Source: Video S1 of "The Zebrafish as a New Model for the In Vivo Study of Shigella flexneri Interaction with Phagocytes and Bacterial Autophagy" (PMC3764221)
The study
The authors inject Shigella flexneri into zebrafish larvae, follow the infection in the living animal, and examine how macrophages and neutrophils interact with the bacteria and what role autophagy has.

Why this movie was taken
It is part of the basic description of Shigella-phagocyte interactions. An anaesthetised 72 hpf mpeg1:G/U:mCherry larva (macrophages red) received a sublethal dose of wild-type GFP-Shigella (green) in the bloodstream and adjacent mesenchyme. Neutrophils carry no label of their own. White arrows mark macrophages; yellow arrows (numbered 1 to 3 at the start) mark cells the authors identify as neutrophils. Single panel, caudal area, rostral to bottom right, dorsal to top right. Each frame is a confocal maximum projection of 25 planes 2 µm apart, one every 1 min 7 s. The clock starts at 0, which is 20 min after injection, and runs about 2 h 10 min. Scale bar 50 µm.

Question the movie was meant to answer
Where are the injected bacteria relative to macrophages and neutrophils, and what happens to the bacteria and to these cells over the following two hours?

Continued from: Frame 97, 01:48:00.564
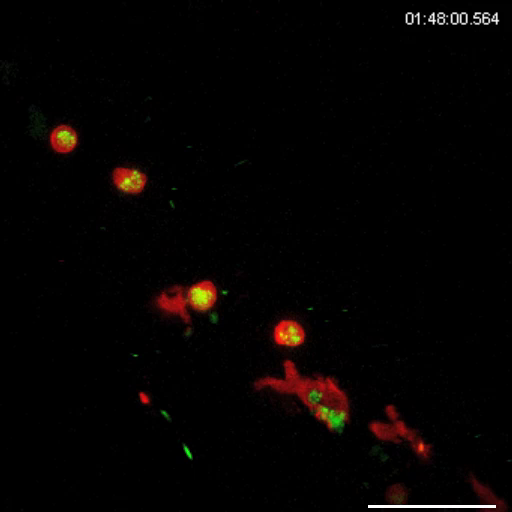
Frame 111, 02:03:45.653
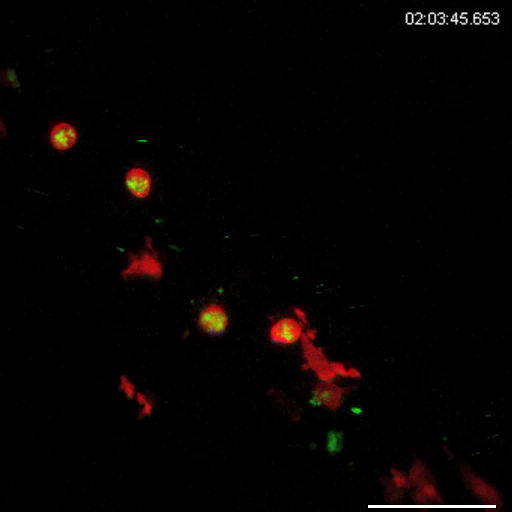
The central loaded macrophage, anchored for nearly two hours, is abruptly displaced. It holds its place until about 2:01:30, then shifts roughly 10 µm rostro-ventrally while its loaded neighbours stay put. Its crisp mCherry rim and its GFP both dim modestly and become hazier, while a few GFP granules stay near its former site. Loss of attachment with a change in depth fits this best. Early damage cannot be excluded, but in another larva of this study a dying macrophage lost its mCherry almost at once and kept its GFP, which is not seen here. The authors now arrow four macrophages of the original six; the dim rostral body is still faintly visible but unmarked.

The scavenging group did not consume the cluster: mCherry-negative GFP bodies re-emerge from about 1:53, and one cell-sized body separates ventrally, weakening my phagocytic-cup reading. Some GFP still overlaps a macrophage. The group then stretches to touch the round survivor of the pair.

The ventral "fragment" becomes a spread macrophage within two minutes, then shrinks again, so it had probably left the imaged depth rather than died. The central macrophage's neighbour crawls about 20 µm caudally without visible GFP cargo.

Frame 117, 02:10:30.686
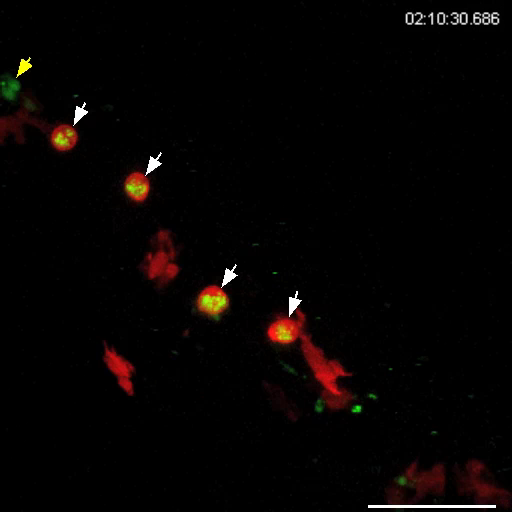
The central loaded macrophage settles again near its old position. Its crisp mCherry signal returns within about two minutes as it moves some 7 µm back dorso-caudally, which fits displacement and a change in depth. Its GFP stays packed on one side, beneath an mCherry-rich cap.

The cell-sized, mCherry-negative body near the macrophage group, probably a living neutrophil, extends dorsally beside the old cluster, then crawls away rostrally, covering roughly 40-50 µm in under six minutes if one cell. It stretches by the rostral macrophages, where only a small GFP spot remains. Capture is possible, but so are departure and overlap in depth.

Caudally, a macrophage reaches toward the end loaded macrophage, and the authors mark a granular neutrophil nearby.

Over two hours, free GFP bacteria have fallen to about a twentieth of their starting number here, and one loaded macrophage lost most of its GFP before it disappeared. Four loaded macrophages remain GFP-positive; since 26 min their GFP has declined by about 20-40%, largely alongside their mCherry, so bleaching or depth may explain much of it. Infection is therefore contained here rather than cleared, and persistent GFP alone does not show whether those bacteria are alive.

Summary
Macrophages and neutrophils share containment of injected *Shigella*, but they behave differently. At clock zero, 20 minutes after injection, six arrowed macrophages are already rounded and GFP-filled, while many bacteria stream past, probably in blood. Most loaded macrophages hold position. Lightly loaded ones crawl, branch and touch other phagocytes. Bacteria-carrying neutrophils circle, leave and revisit the loaded macrophages.

From about 14 minutes the largest "macrophage" resolves into two cells, so at least seven were loaded. The smaller central one vanishes between 30:22 and 31:30, losing GFP and mCherry together. The vacuole-rich member of the pair loses about two thirds of its GFP between 30 and 52 minutes while its mCherry persists; it then becomes irregular and is lost by 1:03 among neutrophils and macrophages.

Streaming bacteria halve by about 25 minutes, fall to about a fifth by 35-45 minutes and are scarce after 1 hour. From about 1:20 to 2:04, mCherry-negative phagocytes cluster and macrophages cover them, but GFP bodies re-emerge or crawl away. At 2:10:30 four arrowed macrophages remain GFP-positive. The rostral one has faded in both markers.

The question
The movie answers partly. Location is clearest: clock zero shows bacteria streaming outside cells, overlapping loaded macrophages, and in mCherry-negative cells the authors identify as neutrophils. Frames at 14:37 and 34:52 show neutrophils touching and leaving loaded macrophages.

Over two hours, free bacteria dwindle (0 versus 1:10:52 and 2:10:30), while four loaded macrophages survive and keep GFP. Two others disappear, by 31:30 and 1:03. Neither shows the pattern of the dying macrophage in another larva of this study, which lost mCherry abruptly and left its GFP in place: the first lost both signals at once, which favours displacement, and the second lost GFP first, which favours digestion, quenching or removal of its bacteria. Neutrophil loads compact, scatter or fade, but tracks break and numbered identities are often probable only. Projection cannot prove internalisation or transfer, and GFP does not report viability. Bacterial killing, macrophage lysis and engulfment of neutrophils therefore remain unproven.

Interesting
1. Bacterial load and macrophage motility separate: full cells stay round while GFP-poor cells crawl. Heavy uptake or *Shigella* effectors might restrict movement, or sessile vessel-associated cells might simply catch more. The pattern is strong and the cause unknown; the vacuole-rich cell's protrusions argue against complete paralysis. Compare avirulent (T3SS-deficient) *Shigella*, inert beads and a vessel reporter.

2. Neutrophils revisit loaded macrophages, and the vacuole-rich macrophage empties of GFP while one presses against it. Neutrophils scavenge failing infected macrophages in this model (reviewed in PMC5894947), so they might remove bacteria; the macrophage's own digestion or acid quenching is at least as likely, since no transfer is seen. The GFP loss is firm, because its mCherry and its partner's GFP stay steady; the cause is not. Label neutrophils with mpx reporters, mark bacteria photoconvertibly, add a pH-insensitive label, and compare contact times with randomised tracks.

3. Streaming bacteria dwindle without an obvious matching gain in the visible macrophages. Uptake elsewhere is possible, perhaps by scavenger endothelium, implicated in nanoparticle clearance in zebrafish embryos (PMC9665412); killing or reduced flow could also contribute. The remaining free bacteria stay equally bright, so bleaching is unlikely. I am confident of the decline, not of the destination. Image whole larvae with endothelial reporters, measure flow and count live bacteria.

